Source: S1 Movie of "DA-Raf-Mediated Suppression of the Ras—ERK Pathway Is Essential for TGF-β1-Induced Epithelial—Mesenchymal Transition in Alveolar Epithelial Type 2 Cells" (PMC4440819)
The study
The authors use RLE-6TN cells, a rat alveolar epithelial type 2 cell line, to study how TGF-β1 signalling leads to epithelial–mesenchymal transition. They test the roles of the Ras–ERK pathway and of DA-Raf, a splicing isoform of A-Raf that antagonises this pathway, using growth factors, inhibitors, active mutants and siRNA knockdown.

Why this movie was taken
It is the control siRNA condition, for comparison with a DAraf siRNA cell filmed in a separate movie. The cell expresses mCherry-tagged mouse Smad2, a protein that carries TGF-β signals, and was transfected with control siRNA. TGF-β1 (0.5 ng/ml) was added to the medium and the live cell was imaged by confocal laser-scanning microscopy every 24 s for 60 min. Single panel; colours are a pseudocolour scale of mCherry–Smad2 fluorescence intensity, not different markers. No colour key or scale bar is visible in the frames supplied. The printed clock (h:min:s) runs from 00:00:00 to about 01:00:00.

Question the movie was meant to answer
Where is Smad2 located in a control cell during the hour after TGF-β1 addition, and does its distribution between cytoplasm and nucleus change?

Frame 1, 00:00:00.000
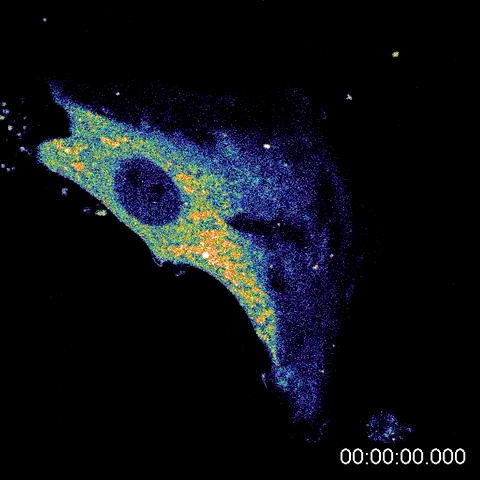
This RLE-6TN cell is a reporter for the route TGF-β takes from membrane to genes. In many cell types, TGF-β1 brings type II and type I receptors together, and the type I kinase phosphorylates the C-terminus of Smad2. Phospho-Smad2 then joins Smad4, builds up in the nucleus and regulates transcription, including EMT genes. Smad2 shuttles even without ligand, so its location reflects a balance of import, export and retention by binding partners. The movie asks whether that balance shifts within an hour of TGF-β1 when DA-Raf, the Ras–ERK antagonist, is left intact.

At clock zero the balance lies strongly toward the cytoplasm. The oval nucleus is a sharply bounded, Smad2-poor compartment, with still darker patches inside that are probably nucleoli, while mCherry–Smad2 fills the surrounding cell body. This is the distribution expected before receptor signalling has had time to act. The cell is polarised, with a thick body along a concave, smooth edge and a broad, fan-like lamella on the other side. The weak lamellar signal probably reflects thin cytoplasm in the confocal section rather than Smad2 exclusion. The brightest perinuclear patches could be thicker cytoplasm, Smad2 on endomembranes, or overexpressed protein clustering; one frame cannot separate these.

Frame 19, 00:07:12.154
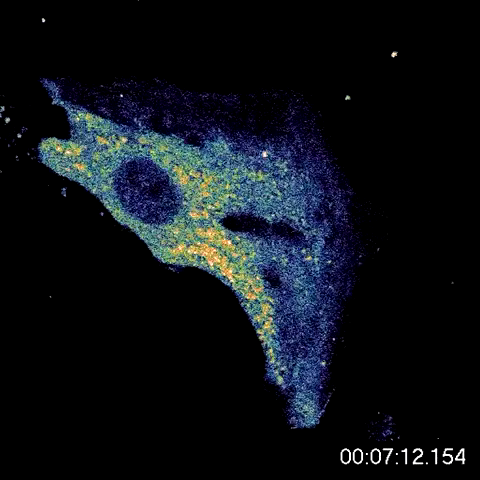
Smad2 is still held mainly in the cytoplasm seven minutes after the clock starts: the nucleus keeps its sharp, Smad2-poor outline. The nucleoplasm stays level for about four minutes and then gains at most slightly on the surrounding cytoplasm, too little yet to call a shift. This doesn't mean the receptors are silent. Visible nuclear build-up is slow elsewhere too: in TGF-β-treated mouse fibroblasts, tagged SMAD2 reached its nuclear peak after about 66 minutes on average (PMC6440972). Phospho-Smad2 probably has to accumulate, pair with Smad4 and be retained first. This reporter shows location, not phosphorylation.

The lamella looks richer in Smad2 now and the perinuclear cytoplasm weaker, but lamellar signal rose early, fell, then rose again abruptly. Such reversals suggest the optical section shifted toward the substrate, not Smad2 moving outward, and support the thin-cytoplasm reading. The perinuclear Smad2-rich zones largely keep their places, favouring thick cytoplasm or stable organelle-associated pools. An elongated Smad2-free slot persists in the lamella, perhaps a vacuole or a gap in the thin sheet. Thin arcs come and go just beyond the tail tip from the first minutes, probably membrane ruffles.

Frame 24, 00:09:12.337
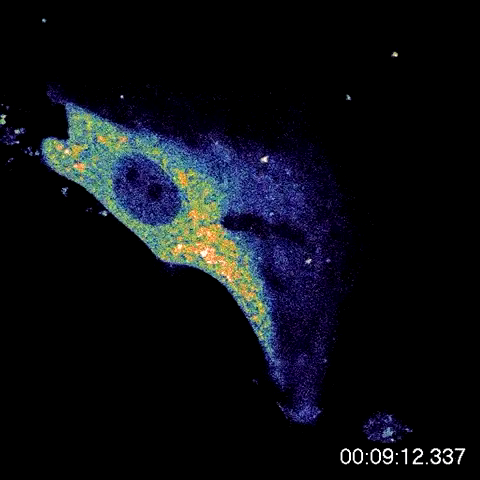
Smad2 remains mostly cytoplasmic two minutes later, but the nucleus has begun to gain a little. The cell holds almost the same pattern until the last 24 s step, when the whole lamella and the narrow tail dim together and the thick body stands out. Smad2 is probably not retreating from the lamella: debris outside the cell changes at the same moment, so the optical section has most likely moved up, away from the substrate.

This higher section cuts the nucleus more cleanly, and the two round Smad2-poor bodies stand out, supporting the nucleolus reading. The nucleoplasm is slightly clearer than in the similarly high sections of the first five minutes, so refocusing alone does not explain it. Entry and retention are probably starting to exceed export, as expected once receptors supply phospho-Smad2, although cytoplasm still holds far more. Blur from cytoplasm above and below could add to the nuclear signal but should be similar in matched sections. The richest perinuclear zones stay in place despite the refocus, consistent with thick cytoplasm or anchored pools.

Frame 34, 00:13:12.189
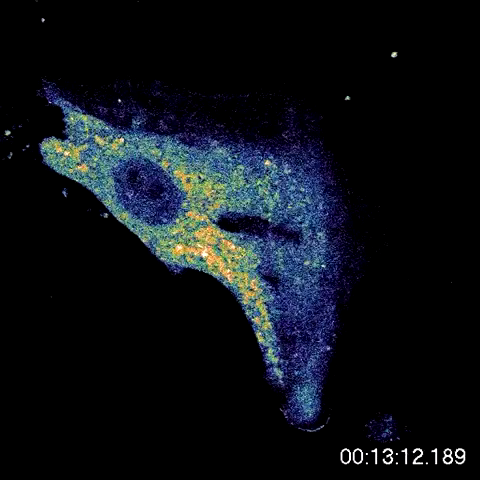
Smad2 still sits mainly on the cytoplasmic side at thirteen minutes, but the nucleoplasm keeps gaining slowly. It is richer at 13:12 than in the similarly low section at 8:24, and between refocuses it lightens a little from 9:12 to 12:48. Receptor-phosphorylated Smad2 is probably beginning to be retained, while most of the bulk pool has not shifted because export and cytoplasmic retention still outweigh nuclear capture.

The cell largely holds its pattern until after 12:24. Then Smad2 signal rises across the lamella, while the nucleoli blur and debris outside the cell fades, reversing the earlier refocus. The optical section has probably dropped toward the substrate again, so this is not Smad2 flowing outward. The slot stays Smad2-free and becomes sharper against the fuller lamella, which favours a real gap or vacuole over a focus artefact.

The tail tip rounds into a more Smad2-rich knob, starting before the refocus, so cytoplasm may be gathering there. Thin arcs edge it at 12:48 and 13:12, probably ruffles. The richest perinuclear pools remain in place, again suggesting thick cytoplasm or anchorage.

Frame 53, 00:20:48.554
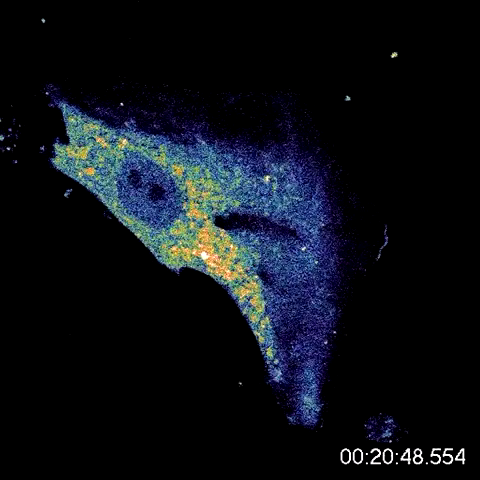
Smad2's balance keeps tipping toward the nucleus, now plainly enough to see. By 20:48 the nucleoplasm holds visibly more mCherry–Smad2 than at 13:12 and its border with the cytoplasm is softer, though cytoplasm is still richer. The gain is gradual across the interval and continues the slow rise that began earlier. Lamellar signal rises and falls with focus, but the nuclear gain persists. The two nucleoli stay dark and stand out more, which blur from overlying cytoplasm would not readily produce. Receptor-phosphorylated Smad2 is therefore probably entering and being retained, perhaps with Smad4, although location alone cannot show phosphorylation.

The richest perinuclear pool, including one intense spot, stays put. The blunt process beyond the nucleus, opposite the lamella, shortens, probably by local retraction. Bright thin arcs flash well beyond the visible lamella around 15:12 and again from 20:24, so the cell's true leading margin is probably a very thin ruffling sheet that carries too little Smad2 to show otherwise. The tail knob's signal fluctuates with focus and its rounded outline is lost, so my earlier suggestion of cytoplasm gathering there is weakened.

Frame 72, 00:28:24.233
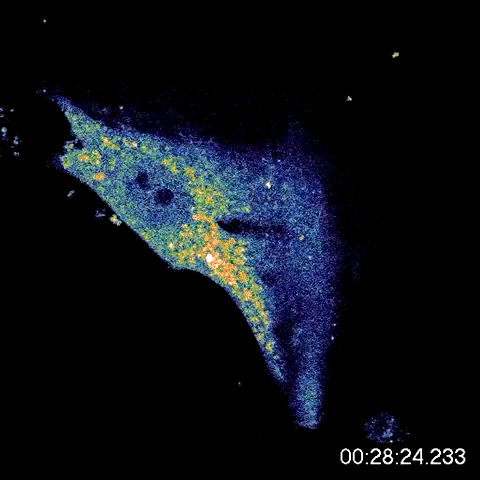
Smad2 keeps shifting toward the nucleus. By 28:24 the nucleoplasm is approaching the neighbouring diffuse cytoplasm but remains poorer, and the nuclear border is soft. The gain is gradual and survives focus changes: at 26:00 and 28:24 the nucleoli are as crisp as at 20:48, yet the nucleoplasm is brighter. Import plus retention therefore probably outpaces export, as expected if receptors keep supplying phospho-Smad2. The diffuse perinuclear cytoplasm holds nearly steady meanwhile, so its larger volume can probably supply the nucleus without obvious depletion. The nucleoli still exclude Smad2, and the intense perinuclear pool persists.

The cell also creeps: the nucleus moves toward the lamella and the blunt rear retracts, while the lamellar margin barely advances, although a thin ruffle arc flashes beyond it at 24:00. Small specks lie just outside the concave edge, as they have from the start, and those touching the edge shift along with it and brighten from about 26:24, so they are probably attached to the cell. The slot narrows and its far end fills, and a smaller Smad2-poor gap beside the tapering body fades, so cytoplasm is probably closing both.

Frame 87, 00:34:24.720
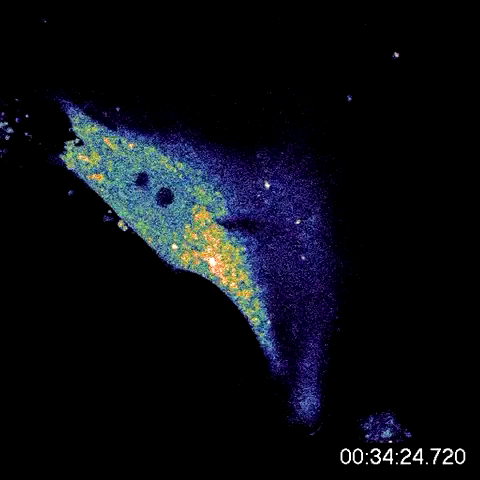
Smad2 is moving toward an even split between nucleus and diffuse cytoplasm. Through 33:36 the nucleoplasm keeps gaining mCherry–Smad2 gradually, at about the pace of the preceding minutes. By 34:24 it blends into the neighbouring cytoplasm and only the Smad2-poor nucleoli mark the nucleus clearly. Part of that last step is optical: the lamella dims abruptly as the section probably moves up, so the extra nuclear brightness isn't all import. Still, a higher section at 9:12 showed a clearly Smad2-poor nucleus, which supports real accumulation since then. Phospho-Smad2 retention with Smad4 remains the likely cause.

The intense perinuclear pool stays put, so it still looks anchored rather than available for import.

In low sections before the last refocus the slot is only about half as long as it was near 20 minutes, so cytoplasm is probably closing it from its far end. Thin curved rims continue to appear intermittently around the tail tip, probably brief membrane ruffles or protrusions, without lasting tail advance.

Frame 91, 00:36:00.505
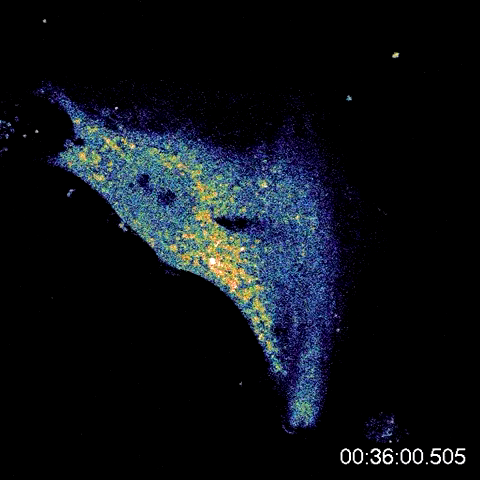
Smad2 is now close to evenly split between nucleus and diffuse cytoplasm. The nucleoplasm looks level from 34:24 to 35:36, but that is too short to tell a balance of entry and export from the slow gain already under way.

At 36:00 the lamella and tail brighten abruptly while the nucleoli shrink and blur, so the section has probably dropped toward the substrate rather than Smad2 flowing outward. The drop also gives a useful check: the nucleoplasm is a little richer relative to its surroundings than in the similarly low section at 33:36, and far richer than at 13:12, when the nucleus was clearly Smad2-poor. That strengthens the case that the nuclear gain is real, is still continuing and was not made by the 34:24 refocus. The intense perinuclear pool stays put through both planes.

The tail tip keeps a thin, reshaping rim, probably continued ruffling, without advancing.

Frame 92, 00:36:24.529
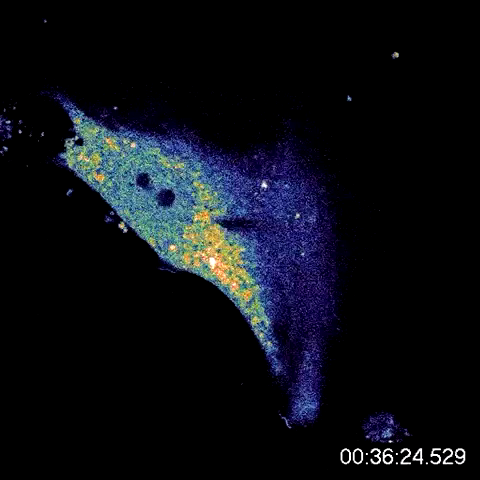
Smad2 keeps its nearly even split between nucleus and diffuse cytoplasm; import and export would not be expected to shift the bulk pool measurably in 24 s. The lamella and tail dim together while both nucleoli turn round and crisp, so the section has almost certainly risen again rather than Smad2 draining inward. This cleaner cut through the nucleus is informative: the nucleoplasm still matches the adjacent diffuse cytoplasm, whereas a comparable high section at 9:12 showed it Smad2-poor. The nuclear pool is therefore real, probably phospho-Smad2 retained with Smad4, and the nucleoli still exclude it.

The intense perinuclear pool stays put. A few lamellar specks persist or sharpen as the sheet around them fades, so they probably sit higher, as vesicles, clustered reporter or material on the upper surface. The slot looks thinner in this plane, so part of the narrowing I reported at 28:24 may have been focal. Thin threads outside the concave edge and tail tip are probably ruffles or retraction fibres.

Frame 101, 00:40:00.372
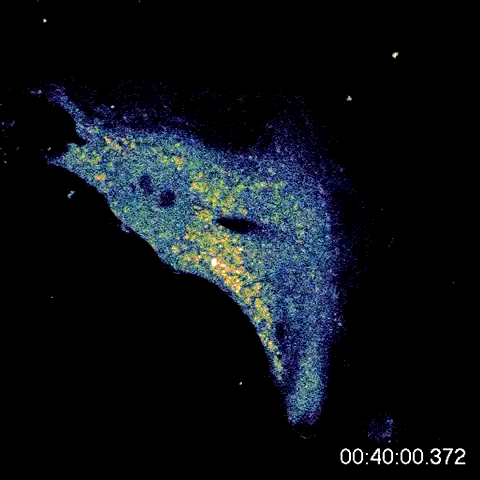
Smad2 continues to edge into the nucleus, bringing nucleoplasm and diffuse cytoplasm to near equality over these three and a half minutes. The clearest test compares 36:24 with 38:24 and 39:36, similarly high sections with crisp nucleoli, in which the nucleoplasm grows slightly richer relative to the cytoplasm around it. Low sections agree, with 40:00 above 36:00. Entry and retention therefore probably still exceed export, though each two-minute step is small. Phospho-Smad2 turnover could contribute, but a location reporter can't show it.

The lamella's Smad2 signal rises, collapses at 38:24 and returns by 40:00 while the nucleoli blur, sharpen and blur again, so the optical section is moving rather than Smad2 flowing outward. The lamellar specks show only in higher sections, supporting a position above the thin sheet. The slot is thin in high sections and wider in low ones, but even at 40:00, in a low section, it is only about half as long as in low sections near 20 minutes, so it has truly contracted. The intense perinuclear pool stays anchored.

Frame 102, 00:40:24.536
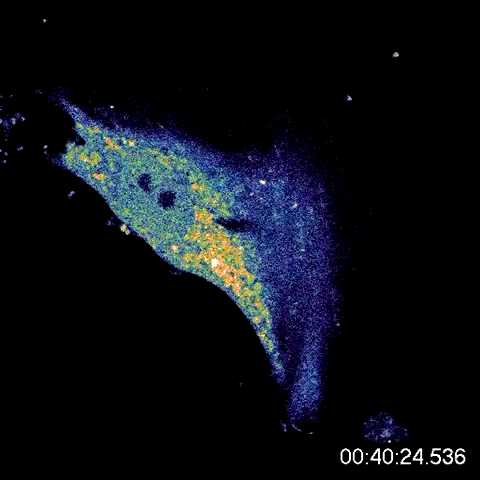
Smad2 stays nearly evenly split between nucleus and diffuse cytoplasm. The nucleoplasm brightens in this single 24 s step, but the perinuclear cytoplasm brightens with it while the lamella and tail dim and the nucleoli sharpen. That pattern fits the section rising into the thick cell body, not a burst of import or Smad2 draining from the lamella.

The higher cut shows how the two pools differ: nuclear Smad2 is spread smoothly around the nucleoli, as expected of a mobile or finely distributed pool, while cytoplasmic Smad2 is patchy, probably because organelles exclude it or hold some of it. The intense perinuclear pool stays anchored.

The slot thins and the lamellar specks return, as in earlier high sections. A bright speck beside the concave edge also sharpens in this plane, so it probably sits above the substrate, perhaps as an attached bleb or as material stuck to the edge.

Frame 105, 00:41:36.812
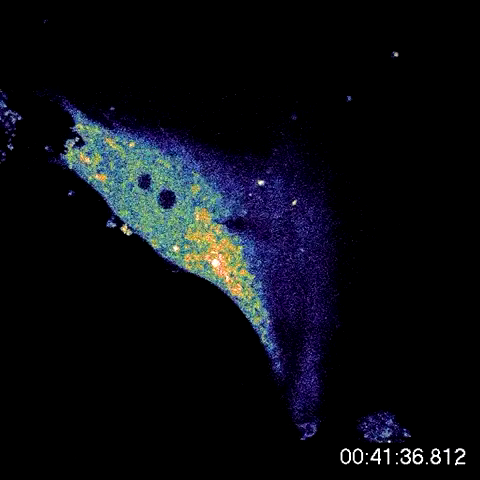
Smad2 in the nucleoplasm has now drawn level with the diffuse cytoplasm. The lamella's signal dips, recovers at 41:12 and then falls to a low level by 41:36, while the nucleoli become larger and crisper, so the section has probably risen well into the thick body. Seventy-two seconds with such refocusing cannot show a gain by itself. But in this clean cut the nucleoplasm fully matches its surroundings, and it is richer relative to them than in the similarly high section at 38:24, so slow accumulation is probably continuing. A match in so clean a cut again argues that nuclear Smad2 is not blur from above or below.

The intense perinuclear spot stays bright in every plane and looks rounder in the higher one, so it is probably a compact aggregate or organelle-associated pool with some height, not merely thicker cytoplasm.

At the tail tip, a broad angular rim at 41:12 gives way to a small curl in the higher section. This fits a membrane ruffle standing or folding above the substrate, though focus and movement can't be fully separated. The tail itself does not advance.

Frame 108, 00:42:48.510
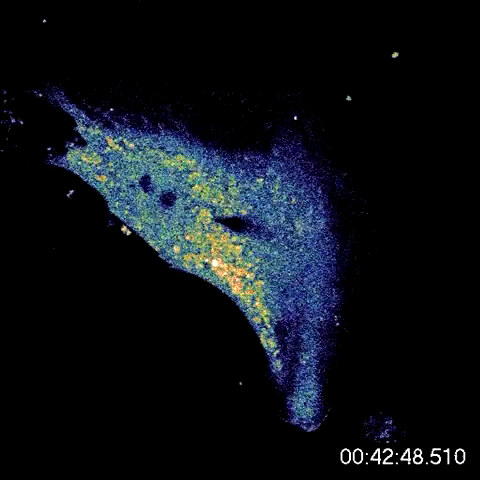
Smad2 stays near an even split between nucleus and diffuse cytoplasm, with no gain separable from noise in these 72 seconds and no return to exclusion. The nucleoplasm holds steady through 42:24, then dims at 42:48 as the lamella and tail brighten sharply and the nucleoli shrink. That fits the section dropping toward the substrate rather than Smad2 being exported and flowing outward.

The lower cut brings out granular, Smad2-rich cytoplasm between the nucleus and the slot, so the nucleus looks a little poorer than these patches while still blending with the smoother cytoplasm around it. The grain probably reflects cytoplasm packed between organelles. The intense perinuclear spot stays put but looks smaller, consistent with a compact body centred higher up.

At the rear, two thin prongs flanking the notch look longer in this plane, so they are probably low, substrate-attached processes, and this isn't clear evidence of protrusion. The tail-tip curl begins spreading into a broader rim by 42:00, before the main refocus, which supports real ruffling.

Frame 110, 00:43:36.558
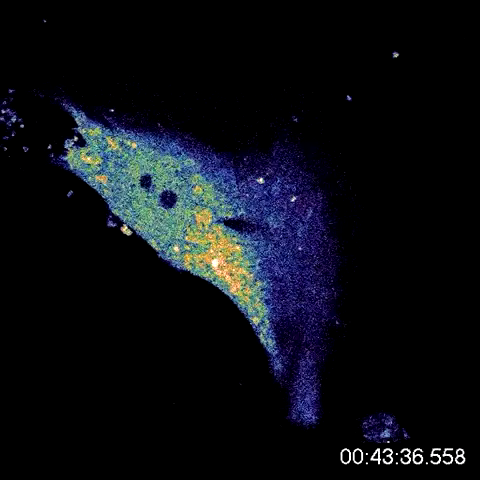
Smad2 stays near an even split between nucleus and diffuse cytoplasm; 48 seconds of changing focus are too short to show a slow gain. The nucleoplasm looks poorer at 43:12, then recovers at 43:36, but the lamella brightens and then collapses over the same steps while the nucleoli blur and become crisp. The section has therefore probably dipped further toward the substrate and then risen, so neither step is a burst of export or import. In the higher cut, Smad2 fills the nucleoplasm smoothly and blends with nearby diffuse cytoplasm, remaining below the patchy perinuclear pool and excluded from the nucleoli, much as at 41:36.

The intense perinuclear spot stays anchored through both planes. The rear prongs look shorter again in the higher cut, supporting low, substrate-attached processes rather than real retraction.

The tail tip has lost its rim at 43:36, although a comparable high section at 41:36 showed a curl. The ruffle has probably folded back or subsided, and the tail has not clearly advanced.

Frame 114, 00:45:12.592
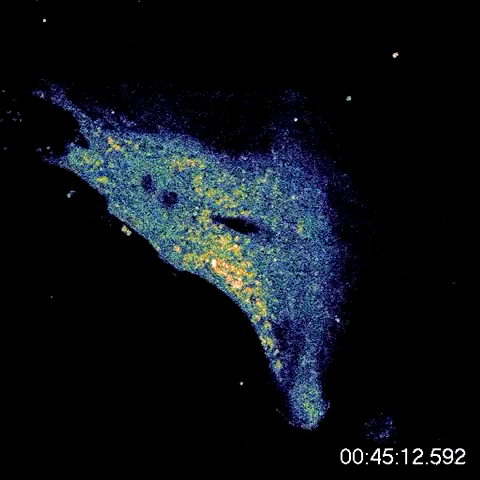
Smad2 stays near an even split, with no measurable change over these 96 seconds. From 43:36 to 44:48 the nucleoli stay crisp and the nucleoplasm keeps matching the neighbouring diffuse cytoplasm, a useful stretch because focus varies little. At 45:12 the nucleoplasm dims while the lamella and tail brighten, the nucleoli shrink and the lamellar specks vanish. The section has probably dropped toward the substrate, so this isn't export: compared with the similarly low cut at 40:00, the nucleoplasm is slightly richer relative to its surroundings, consistent with a slow continuing gain. The lower cut again shows granular, Smad2-rich cytoplasm bordering the nucleus on its lamellar side, and a smaller intense spot that stays anchored.

The tail tip renews its ruffling: a thin arc appears just beyond it by 44:24 and is broader by 44:48, before the main refocus. Its loss at 43:36 was therefore probably a pause between cycles, likely driven by local actin assembly and membrane folding, which this reporter doesn't show. The tail makes no clear lasting advance. The rear prongs lengthen again in the low section, supporting substrate-attached processes.

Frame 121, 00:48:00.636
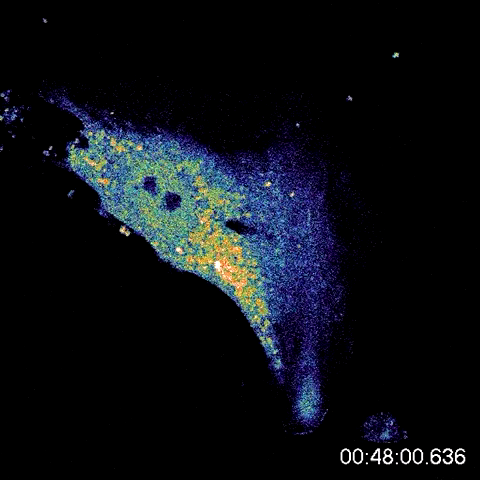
Smad2 edges further into the nucleus. Through 47:36, in fairly low sections, the nucleoplasm is about level with the neighbouring diffuse cytoplasm, slightly above where it stood in the equally low cut at 43:12. At 48:00 nucleoplasm and perinuclear cytoplasm brighten together while the lamella and tail dim and the nucleoli sharpen, so the section has probably risen rather than a new wave of import begun. In this cut the smooth nuclear pool begins to look a little richer than the diffuse cytoplasm, with patchier cytoplasm and an anchored intense spot around it. Retention therefore probably still gains slowly on export.

The rear prong nearest the concave edge thins to a thread by 47:36 but keeps its length, as expected of a retraction fibre left attached while the blunt rear beside it hardly moves. It fades at 48:00 as the section rises. At the tail tip, a thin rim persists in both planes, consistent with continued ruffling without lasting advance.

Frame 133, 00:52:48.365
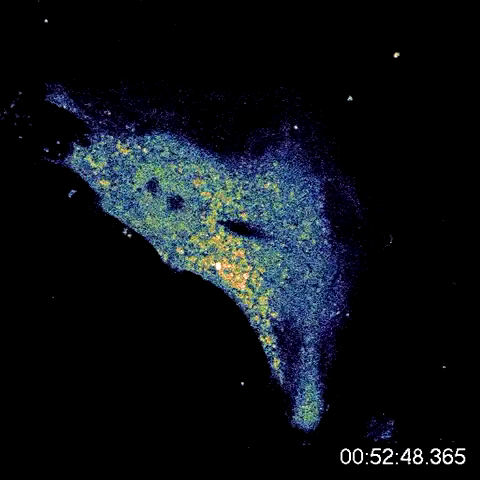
Smad2 keeps accumulating in the nucleus. At 51:12 and 52:00, in middling to fairly low sections, the nucleoplasm stands out as a smooth pool, slightly richer than the diffuse cytoplasm beside it. At 52:48 the lamella brightens and the nucleoli blur as the section drops, yet the nucleoplasm still looks richer than in the similar low section at 48:48. Continued phospho-Smad2 retention could explain this; each step is small, but the rise is steady across the interval. The patchy perinuclear pool remains richest, and the intense spot stays anchored.

The concave edge sharpens into a small corner below the nucleus by 49:36 and has rounded off again by 52:48, in an equally low section, so it is probably a brief real shape change, perhaps an adhesion holding and then letting go. The margin opposite the concave edge, between nucleus and lamella, bows slightly further inward. Faint arcs beyond the lamellar margin at 50:24 and 52:48 are probably thin ruffles; the main lamella shows no clear advance.

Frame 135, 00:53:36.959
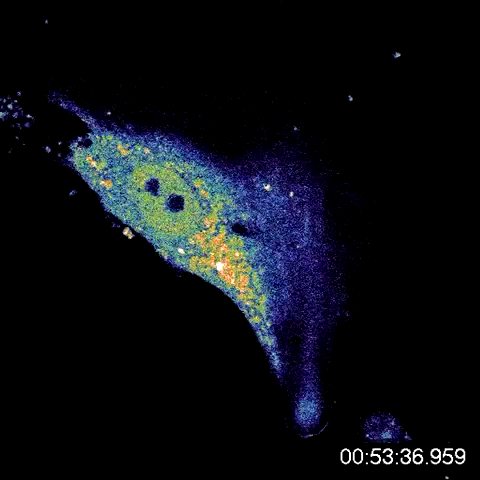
Smad2 now looks modestly enriched in the nucleus, reversing the exclusion seen at the start. By 53:36 the nucleoplasm forms a smooth oval richer than the diffuse cytoplasm around it, while the nucleoli stay empty and the patchy perinuclear pool remains richest. The contrast builds as the lamella and tail dim and the nucleoli sharpen, so the section is probably rising, and thinner cytoplasm beside the nucleus may exaggerate it. These 48 seconds therefore don't show a burst of import. However, in high sections the nucleoplasm matched nearby cytoplasm at 43:36 and only slightly exceeded it at 48:00, so the slow gain is real, probably through continued retention of phospho-Smad2 with Smad4.

The intense perinuclear spot stays anchored. A round Smad2-free space shows at the rear notch, as it has in high sections since about 36 minutes, so it is probably the notch bridged by cytoplasm higher up rather than a new vacuole. A thin arc at the tail tip fits continued ruffling without advance.

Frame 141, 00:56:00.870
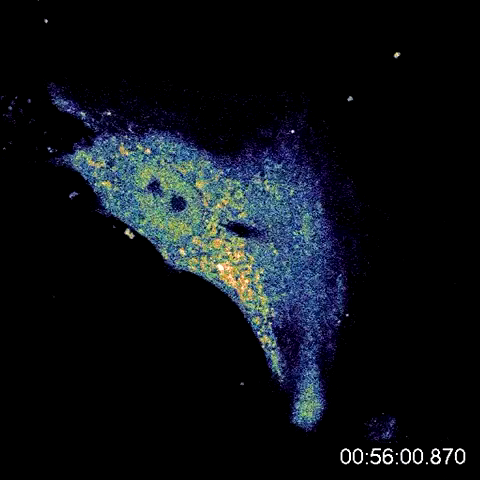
Smad2 keeps its modest nuclear enrichment. From 53:36 to 55:36 focus is nearly constant, and the nucleoplasm stays a smooth pool richer than the diffuse cytoplasm beside it, rising only about as much as noise over two minutes. At 56:00 the nucleoplasm dims and its border blurs, but the lamella and tail brighten, the slot widens and the lamellar specks vanish. The section has probably dropped toward the substrate, so this isn't export. Nuclear enrichment is fainter in this cut, suggesting that the higher plane exaggerated it somewhat, but it is stronger than in the similarly low section at 52:48, so entry and retention probably still slightly exceed export.

The tail-tip arc fades by 54:48 while focus is steady, so a ruffle has probably subsided without advancing the tail. A lengthwise Smad2-richer streak in the outer lamella persists in both planes, perhaps a thicker ridge. The intense perinuclear spot stays anchored.

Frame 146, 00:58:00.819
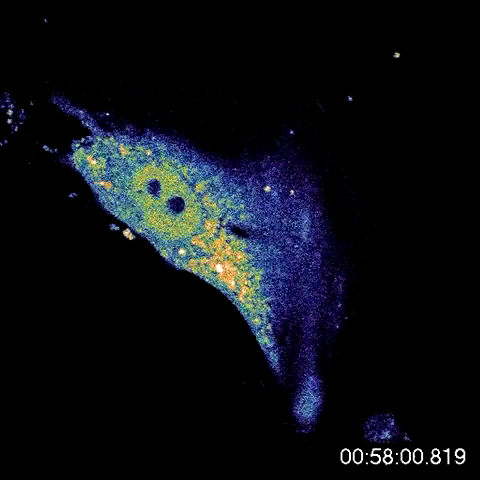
Smad2 stays modestly enriched in the nucleus as the hour closes, and retention probably still slightly outweighs export. At 58:00 the nucleoplasm is a smooth oval, clearly richer than the diffuse cytoplasm around it, and both nucleoli remain empty. Its brightness rises at 56:24, is strong at 57:12, falls at 57:36 and returns at 58:00, always opposite to the lamella's signal. The optical section is therefore moving up and down, and these swings aren't pulses of import and export. Even in the low cut at 57:36 the nucleoplasm looks richer than the smooth cytoplasm beside it, slightly more so than at 56:00, so focus exaggerates the enrichment but probably doesn't create it. The patchy perinuclear pool and its anchored spot remain richest.

A thin arc forms beyond the tail tip at 56:24, spreads by 56:48, lies against the tip at 57:36 and is nearly gone by 58:00. This is probably another ruffle cycle, though the higher final cut may hide more of it; the tail does not advance.

